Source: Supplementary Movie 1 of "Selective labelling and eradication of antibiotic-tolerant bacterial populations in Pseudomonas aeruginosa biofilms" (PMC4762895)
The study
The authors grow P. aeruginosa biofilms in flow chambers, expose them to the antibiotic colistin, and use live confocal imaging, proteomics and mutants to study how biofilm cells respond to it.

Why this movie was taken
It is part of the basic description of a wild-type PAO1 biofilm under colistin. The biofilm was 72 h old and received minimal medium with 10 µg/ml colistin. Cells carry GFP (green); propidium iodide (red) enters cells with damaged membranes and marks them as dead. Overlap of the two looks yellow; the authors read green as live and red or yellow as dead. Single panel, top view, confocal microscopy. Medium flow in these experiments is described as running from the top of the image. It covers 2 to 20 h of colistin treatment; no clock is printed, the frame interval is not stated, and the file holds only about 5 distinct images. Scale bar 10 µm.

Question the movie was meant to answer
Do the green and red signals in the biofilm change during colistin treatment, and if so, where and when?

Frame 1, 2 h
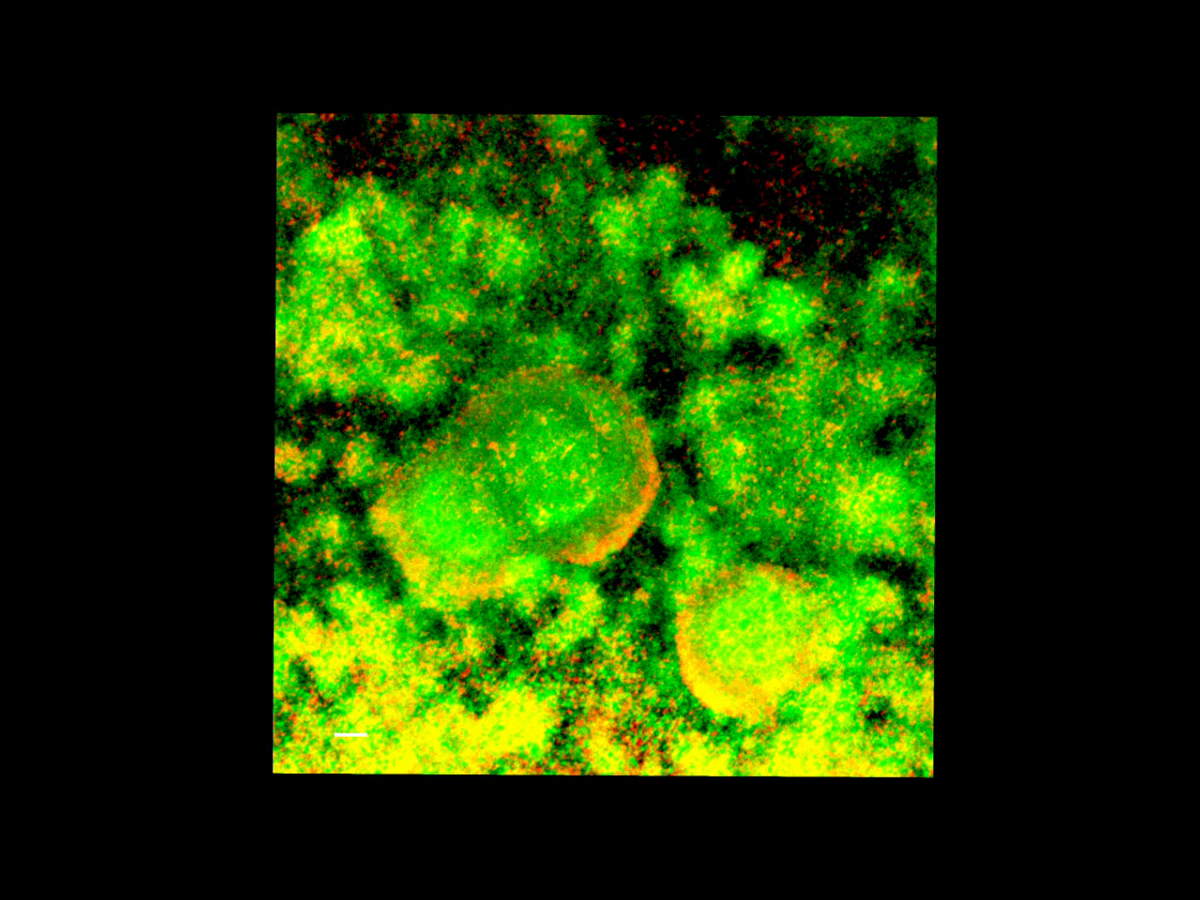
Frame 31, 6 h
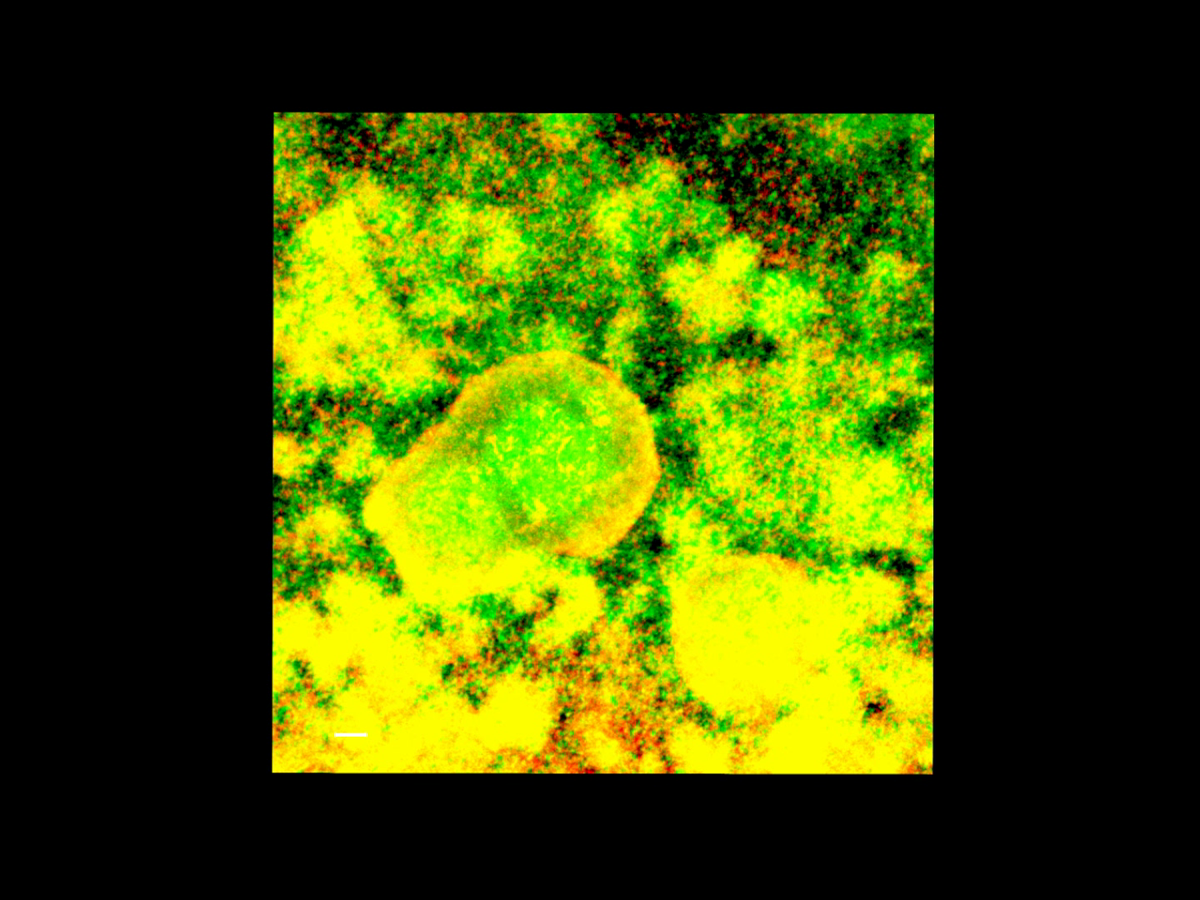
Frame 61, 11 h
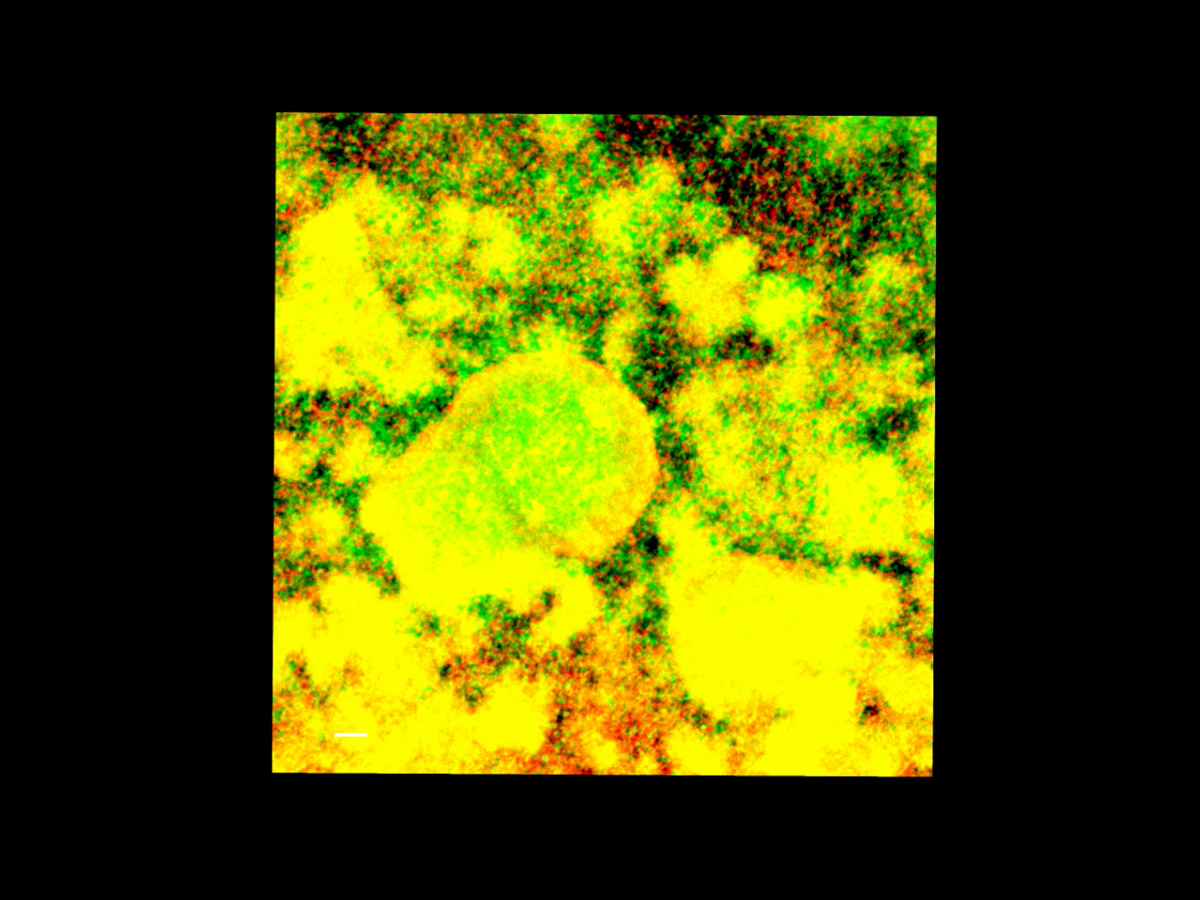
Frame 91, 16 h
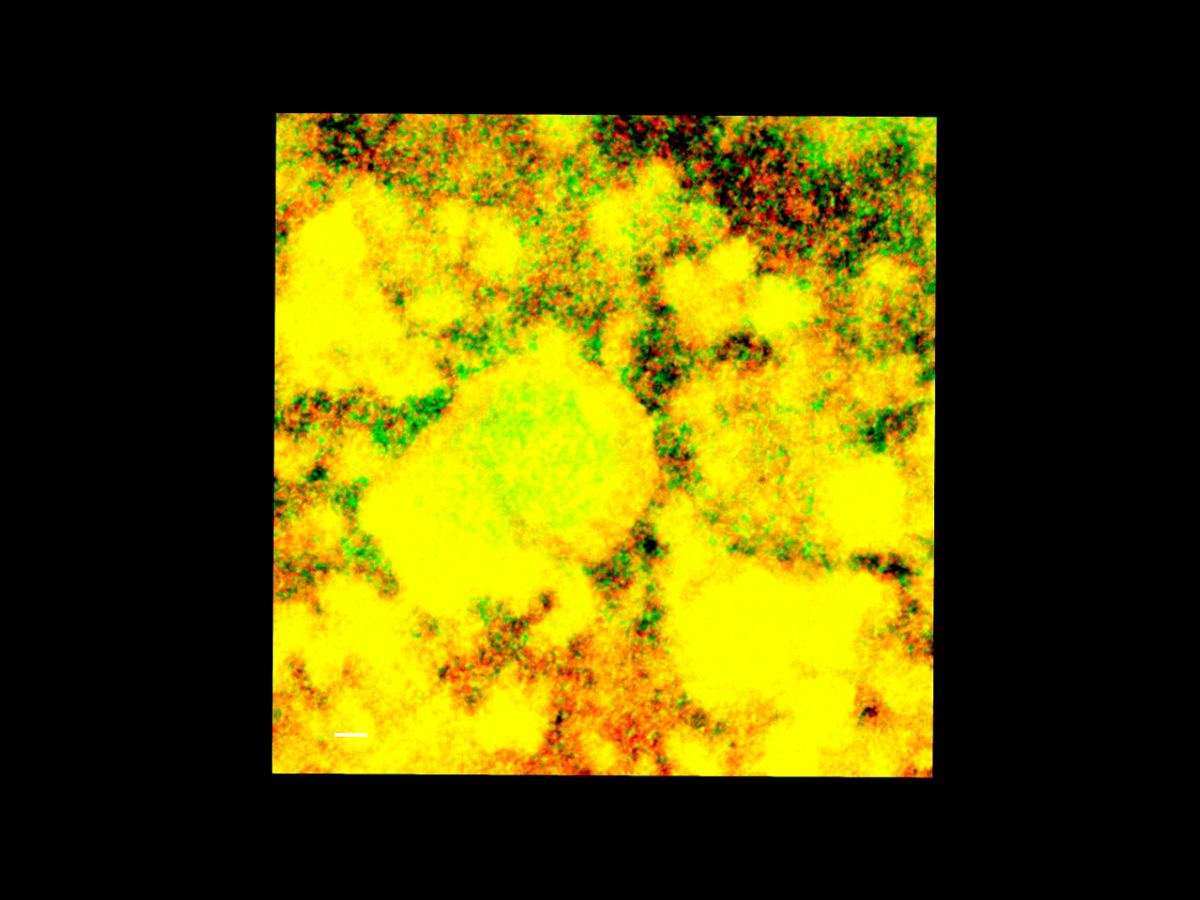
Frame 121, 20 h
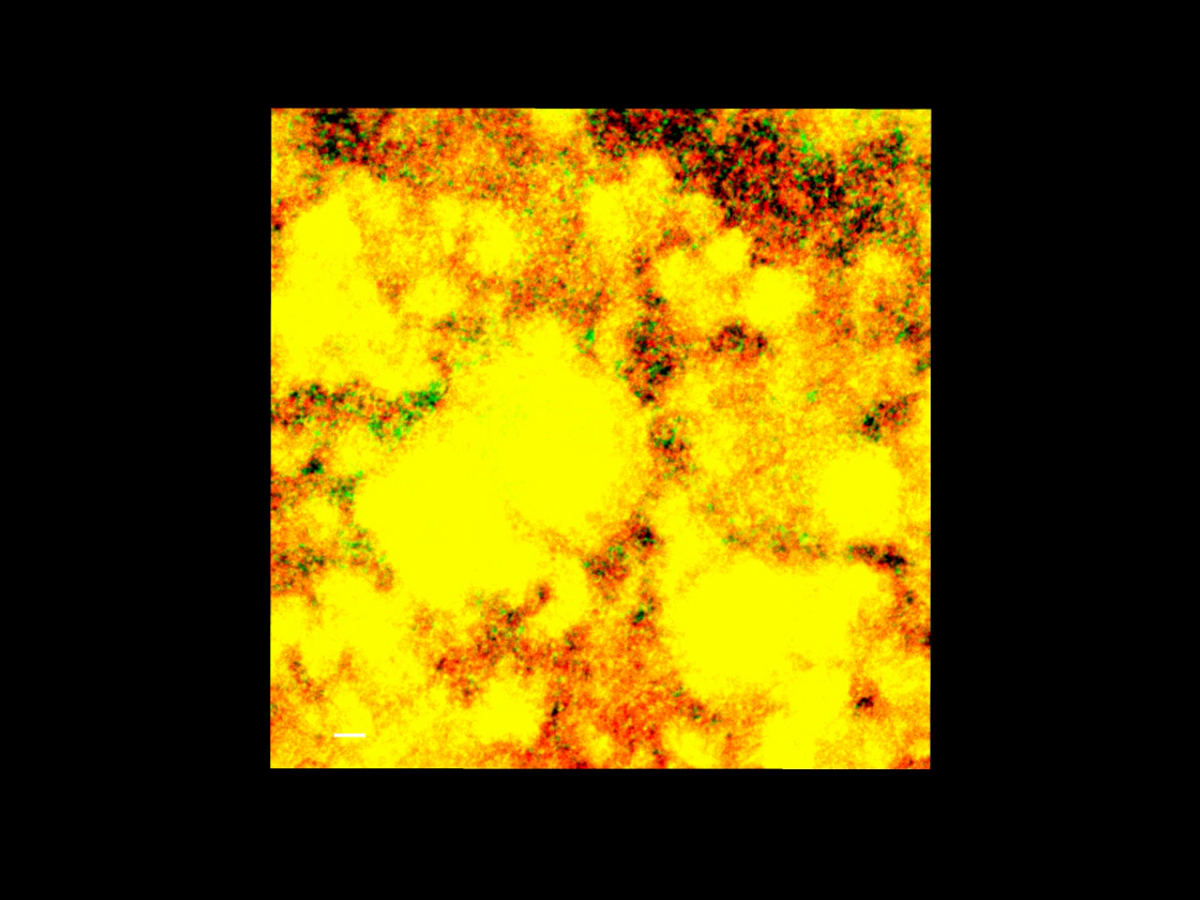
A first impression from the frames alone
The last concentrated GFP-only cells sit in one strip beside the upstream edge of the large colony. Seen: by 20 h nearly all dense biofilm is double-positive and most gaps lean toward propidium iodide, yet this strip keeps a clear concentration of GFP-only cells. It was already GFP-rich at 11 and 16 h. Other gaps keep only scattered GFP-only cells. Established context: the authors' companion movie shows GFP-only clumps thickening against this same edge at 24-34 h. Inference: the strip may be a sheltered or physiologically distinct niche, or a collection point for motile tolerant cells, that seeds the later population. Survival therefore tracks a particular loose interface and not depth inside a colony. The sampling is too coarse to tell residents from arrivals.

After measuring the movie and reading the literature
Last unstained green patch beside large dead colony
A small gap beside one large bacterial colony takes up the death stain later than any other place in view, but it is filling with stain by 20 hours, and only the survivor clumps next to it, 3 of 7, later lie over such unstained cells.

Tests that could not be run come first: there is no second field, no separate optical sections, no tracking from 16 to 24 h and no live-cell assay, so cause is untested. The test against chance clustering is also not significant (p = 0.66 at 16 h, 0.077 at 20 h).

Under colistin, green Pseudomonas cells turn yellow or red as propidium iodide enters. The first reader saw a strip at the upstream notch of a large two-lobed colony that stayed green longest and proposed that it seeds the later tolerant population.

As a ranking this is right for late times. Across 20 threshold pairs the greenest-only window falls in the strip in 20 at 20 h, 15 at 16 h, but only 6 at 11 h. By 20 h, however, its GFP-only fraction has dropped to 0.16 from 0.59.

The time course looks mainly like delay. Green stays level while red rises from 26 to 154 between 6 and 20 h. Twenty-two windows that looked alike at 6 h all went the same way; the strip is the slowest of them, just beyond the next (0.156 versus 0.114). That it exceeds all 22, and its early colour's prediction, goes against plain lag and leaves room for a small local effect.

Visibility matters too. In the first image of Movie 3, aligned to the same field, 4 of 4 living green clumps sit where the 20 h image shows no GFP-only pixels. They were hidden by saturated stain or arrived later; I cannot say which.

The seeding idea gets mixed counts. None of the 4 first clumps overlaps the strip, which is no greener than its surroundings then (0.049 versus 0.045). By the last image 3 of 7 clumps cover 20 h GFP-only cells, all on this same edge, and 4 do not. The 11 and 16 h maps predict the first clumps modestly (0.74, 0.63) but not later ones; the 20 h map does not predict any (0.35-0.48). So the strip may contribute to its neighbours, but not to the whole later population.

Nor are colony edges a refuge in general here: the small colony's three sides show none at 20 h. That is two colonies in one field.

The paper reports substratum survivors and aggregates moving to this edge after 24 h; none of its opened figures or supplement pages shows the earlier strip. What remains new is one slow-staining gap. The likeliest earlier studies could not be opened. Unsaturated z-stacks from 16 to 24 h would decide most of this.

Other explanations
1. Local niche that seeds the adjoining clumps (about 20%). For: in the last Movie 3 image 3 of 7 clumps have 20 h GFP-only above 0.02 beneath them, and these three are the ones on the big colony's upstream edge; the other 4 have 0.000. Two of 7 overlap the strip itself (366 and 503 px). Against: in the first Movie 3 image 0 of 4 clumps overlap the strip or any 20 h GFP-only area, and the strip is no greener than its ring (0.049 vs 0.045). Overlap grows as clumps spread. In gaps, AUC of the 20 h map is 0.35-0.48 in all 8 images; the 16 h map gives 0.63 in the first two images and 0.43-0.52 later; the 11 h map gives 0.74 and 0.70, then 0.41-0.52. The early 11 and 16 h values go somewhat for the niche view.
2. Collection point for motile cells (about 10%). For: later tracks run toward this edge. Against: GFP-only declines before 20 h; five images allow no tracking.
3. Display or registration artefact only (about 5%). Against: 20 of 20 threshold pairs at 20 h; alignment peaks within 4 px of zero shift. For: saturation and changed display between movies.
Seeding of the whole later population: 4 of 7 clumps count against it.

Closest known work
Nearest opened: PMC4762895 (source). Same: this field, survivors at the substratum, later clumps at this edge. Left as new: only that one gap at this edge was the last to take up stain before 20 h, in one field.
PMC5654934 (passages opened): tolerant cells in particular microcolony regions; states that polymyxins preferentially kill dormant interior cells, citing Pamp 2008. Differs: ciprofloxacin, no colony-gap map. That statement concerns colony interiors and neither supports nor excludes the strip.
PMC13390480 (passages opened): siderophore-gene hotspots in PAO1 biofilm and colistin; no survivor map in the passages read.
PMC10666002 (search result only): model of antibiotic held at colony peripheries.
Haagensen 2007 (not available) and Pamp 2008 (not opened) are likely closest by topic, so novelty is not established.

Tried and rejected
A first shuffle null put each cluster on one pixel, gave densities above 1 and was discarded for a shape-preserving one. The claim that the strip leads at 11 h was dropped after the threshold grid (6 of 20). Colony edges as a general refuge: not seen at the small colony's three sides or the big colony's other two; two colonies only. Side views could not resolve the strip. Six searches found no matching strip.

